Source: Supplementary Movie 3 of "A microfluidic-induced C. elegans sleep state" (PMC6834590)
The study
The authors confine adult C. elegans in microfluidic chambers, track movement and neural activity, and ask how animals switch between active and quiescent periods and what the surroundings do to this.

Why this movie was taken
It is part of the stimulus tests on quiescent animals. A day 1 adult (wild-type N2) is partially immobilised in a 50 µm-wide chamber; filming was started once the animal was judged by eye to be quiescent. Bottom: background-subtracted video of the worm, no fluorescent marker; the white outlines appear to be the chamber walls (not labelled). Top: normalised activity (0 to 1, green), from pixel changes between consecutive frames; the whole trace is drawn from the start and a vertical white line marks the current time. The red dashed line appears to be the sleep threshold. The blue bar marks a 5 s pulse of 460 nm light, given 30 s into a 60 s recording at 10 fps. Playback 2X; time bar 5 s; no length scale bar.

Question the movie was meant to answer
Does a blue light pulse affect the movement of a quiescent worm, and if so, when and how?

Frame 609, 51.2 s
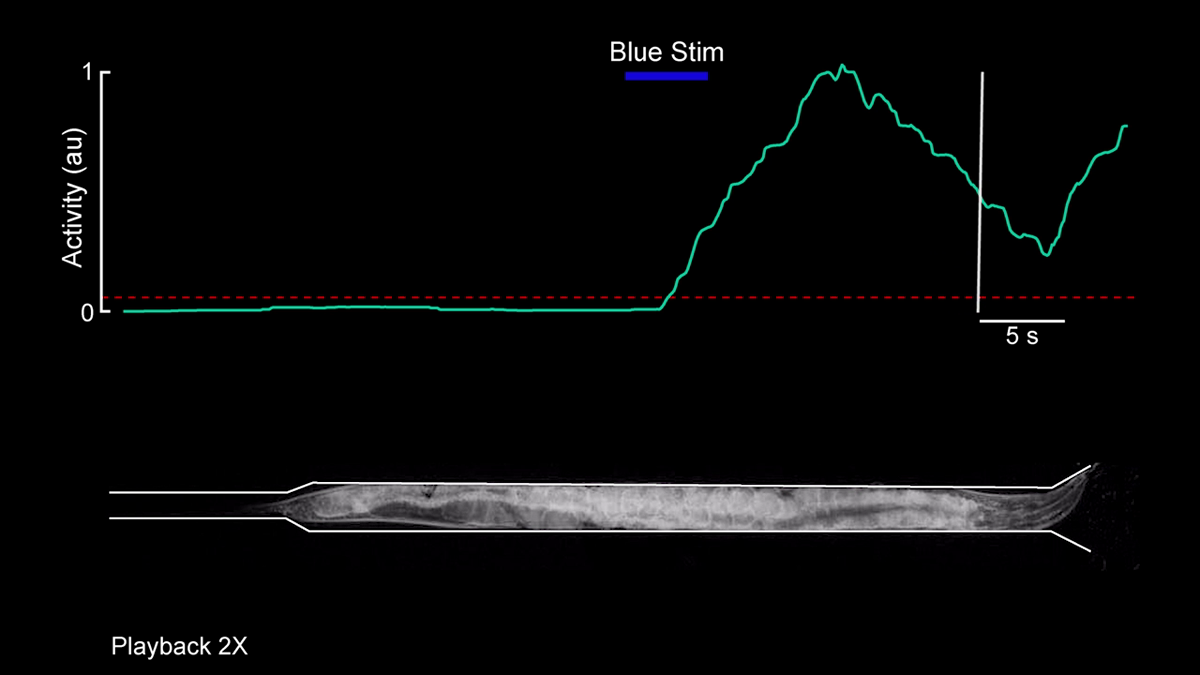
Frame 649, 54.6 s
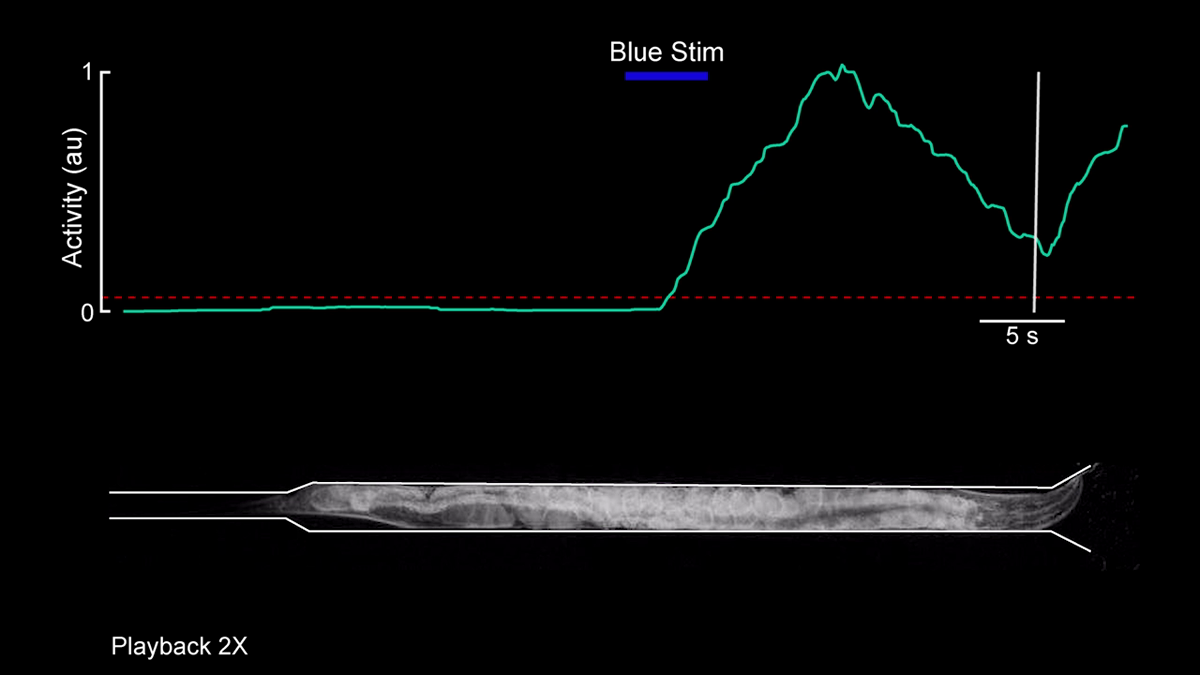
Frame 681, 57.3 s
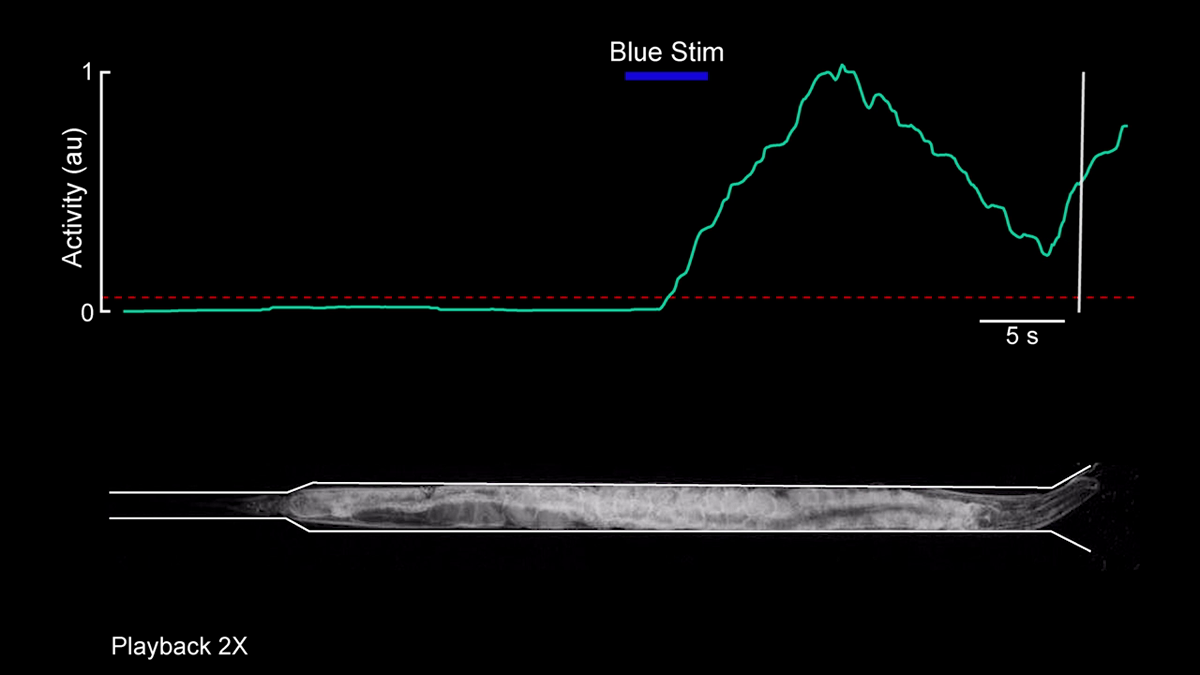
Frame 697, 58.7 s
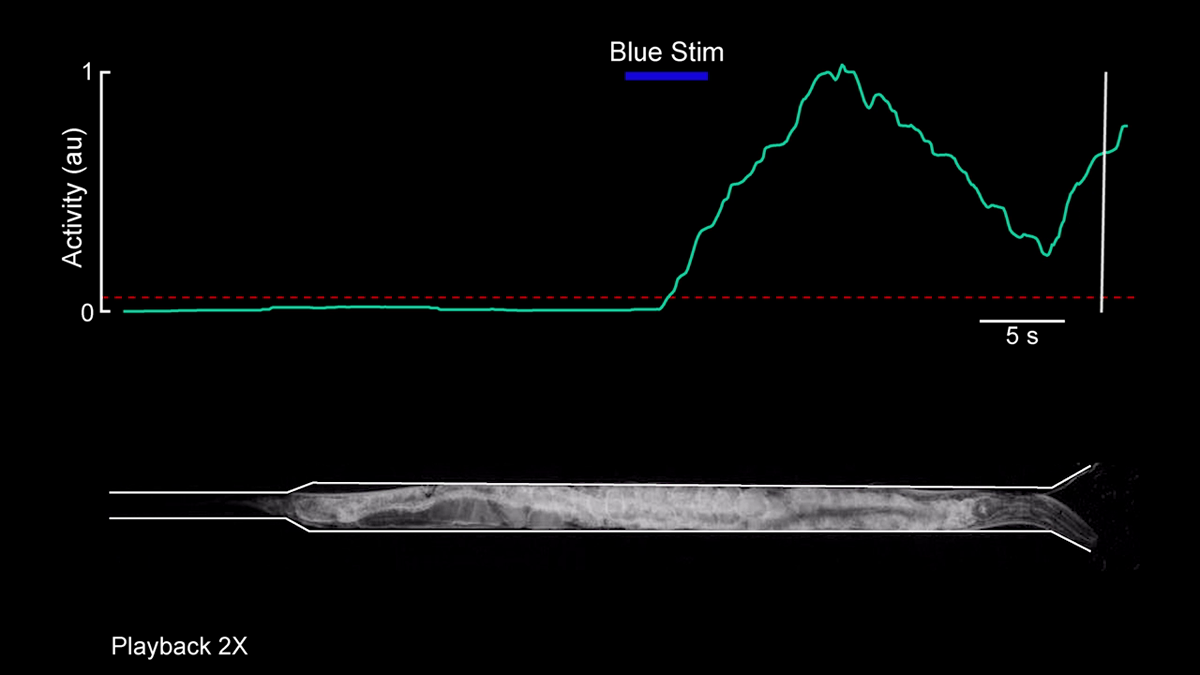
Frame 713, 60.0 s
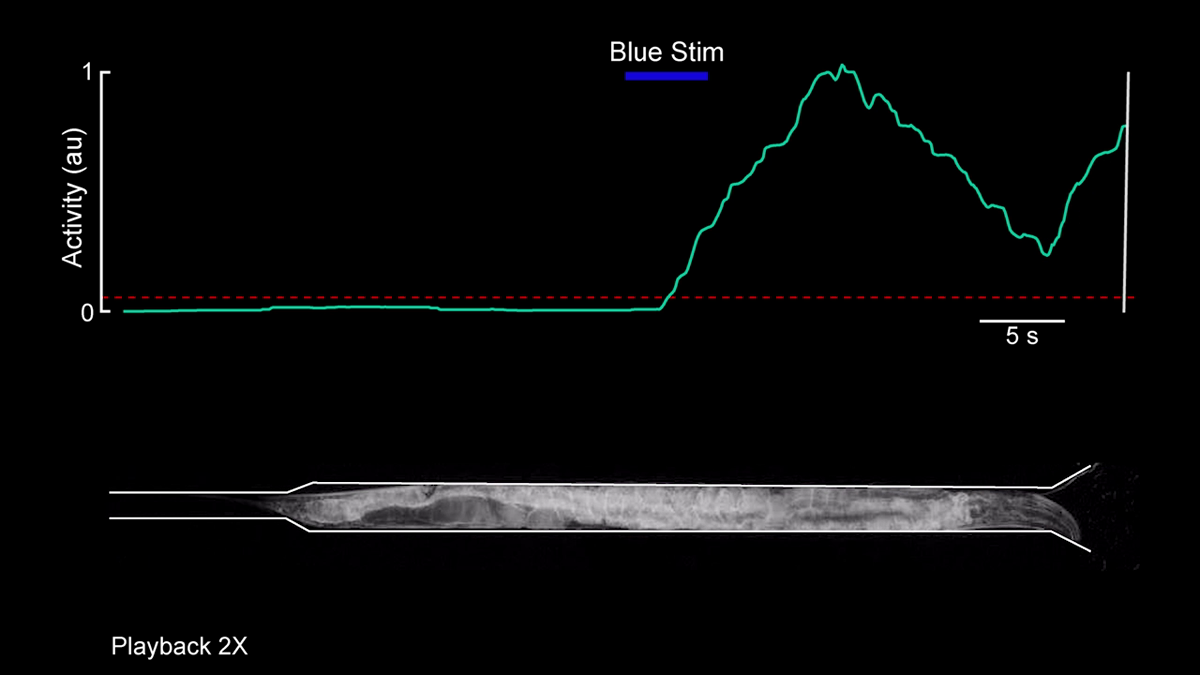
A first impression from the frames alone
The late, unstimulated bout is about as strong as the first light-evoked one. The trace bottoms near 0.25 at about 55 s and ends just over 0.75 at 60 s. If it is a trailing average of about 10 s (inferred in the notes from paired steps), movement in the last 5 s contributes at least about 0.5. The first 5 s of the evoked response raised the trace from near 0 to just over 0.5. The posture agrees: a full head reversal and a trunk slide by 58.7 s. A simple decaying response to a 5 s pulse should not return at full strength without new input. This suggests a switch into an aroused state that generates bouts, or a separate spontaneous bout. The note-by-note reading mentioned persistence but not this equality.

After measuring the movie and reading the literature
Light-woken worm moves vigorously again 20 seconds later
One resting worm woken by a five-second blue flash slowed down and then, 20 to 25 seconds after the flash, moved about as much as when it first woke, which looks most like the uneven movement of an ordinary awake worm, although no unlit control exists to prove it.

The first reader noticed that this worm's movement 20 to 25 s after the light went off seemed as strong as its first response. In the one animal filmed, that is correct. The decisive biological tests cannot be run: there is no unlit control, no second light-pulsed animal on film and nothing after 60 s.

The file holds 90 distinct images. The green trace is a trailing average of roughly 10 s; recomputing the paper's pixel-change count and averaging backwards reproduces it with R2 0.98 to 0.99. Without smoothing, the last 5 s contain 0.90 to 0.97 as much movement as the first 5 s, depending on threshold, with wide uncertainty. Brightness and sharpness are steady. The equality holds for trunk and head but not tail, which reaches only about 0.6.

Between the episodes the worm slowed to about a quarter. In 13 of 13 images it still moved more than the pre-light median, but 2 to 6 of the 13, depending on threshold, were no larger than the biggest pre-light twitch. The episodes are also different acts: a fast trunk slide toward the head first, a slower slide toward the tail later, each with a head swing.

The likeliest reading is that the pulse woke the worm and what follows is ordinary wakefulness. Movie 2, the same chamber width without stimulus, shows swings of 3.0 to 6.8-fold, against 3.5 to 5.0-fold here. Unstimulated wake bouts in small chambers often last minutes (Fig. 1f). One measurement goes against this reading: after a deep dip, Movie 2's animal regained only 0.44 to 0.67 of its earlier maximum at two thresholds, and up to 0.82 at the third, never 0.90. With one animal on each side, that neither proves nor excludes a stronger, light-specific arousal. Simple decay fails here, as the reader said. Renewed quiescence followed by a fresh bout is poorly supported. No cause or neural mechanism was tested.

The paper plots the larger fact. Fig. 2b shows 13 pulsed worms to 60 s; by eye most remain irregularly active, about one goes still for several seconds. The statistics compare only before and after. Movement outlasting a brief stimulus is known elsewhere: minutes after strong stimuli in larval sleep and 1.5 minutes after a 5 s shock. What is left is a near-equality in one animal. The finding is real but ordinary; its use is a caution that this movie's trace is smoothed over about 10 s.

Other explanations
1. Light-specific arousal above ordinary wakefulness that generates bouts (about 17%). For: full-size rebound exceeded anything in Movie 2; long arousal after short strong stimuli is known. Against: Movie 2 is one animal; swing size is ordinary; nothing isolates light.

2. Separate spontaneous bout after renewed quiescence (about 4%). For: 2 to 6 of 13 intermediate images are no larger than a pre-light twitch. Against: 0 of 13 at the pre-light median; trace minimum 0.23 is about four times the 0.06 threshold, although the trace is smoothed; the paper requires 30 s for a sleep bout.

3. Simple decay from the pulse (about 1%). Against: fall to about a quarter, then return to 0.90-0.97. Fails for this one animal.

4. Display, focus or roll artefact (about 2%). Against: unsmoothed, three thresholds, steady brightness and sharpness.

5. Unlabelled disturbance near 55 s (about 1%): no evidence, not excluded.

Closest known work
Nearest: the source, PMC6834590 (opened): same assay, 13 worms plotted awake to 60 s. Left as new: only the near-equality of two 5 s totals in one animal.

PMC4273442 (opened), Nagy 2014: strong stimuli in lethargus were followed by several minutes of movement; forward locomotion persisted 20 s after weak light off. Same: movement outlasts a brief stimulus. Differs: larvae, strong stimulus was vibration, population averages.

PMC10550322 (opened), Tee 2023: 5 s electric shock, speed raised 1.5 min. Differs: electric, crawling animals.

PMC7057961 (opened), McClanahan 2020: after mechanical or blue light stimuli worms move, then become more quiescent, mainly when stressed. Opposite outcome.

PMC7939084 (opened), Lawler 2021: adult microfluidic sleep; notes strong blue light can arouse. No matching time course in passages read.

PMC6162336 (abstract only), Chew 2018: mechanical stimuli cause locomotor arousal through FLP-20.

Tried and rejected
Differences over every file frame: mostly held copies; used the 90 distinct images. Mean absolute difference (3.64 vs 3.68): dominated by baseline noise of 0.9; used thresholded counts. Centred smoothing: fits worse. Exact window: 9 s fits best, paired steps suggest 10 s; unsettled, and the unsmoothed comparison does not need it. My earlier statement that movement stayed above the pre-light level throughout was too wide: it holds against the median, not the largest pre-light image. Movie 2 as a full match: rejected, swing matches but rebound does not. Equality in all body regions: rejected, the tail is 0.6. Pixel measurement of Fig. 2b: not possible here.

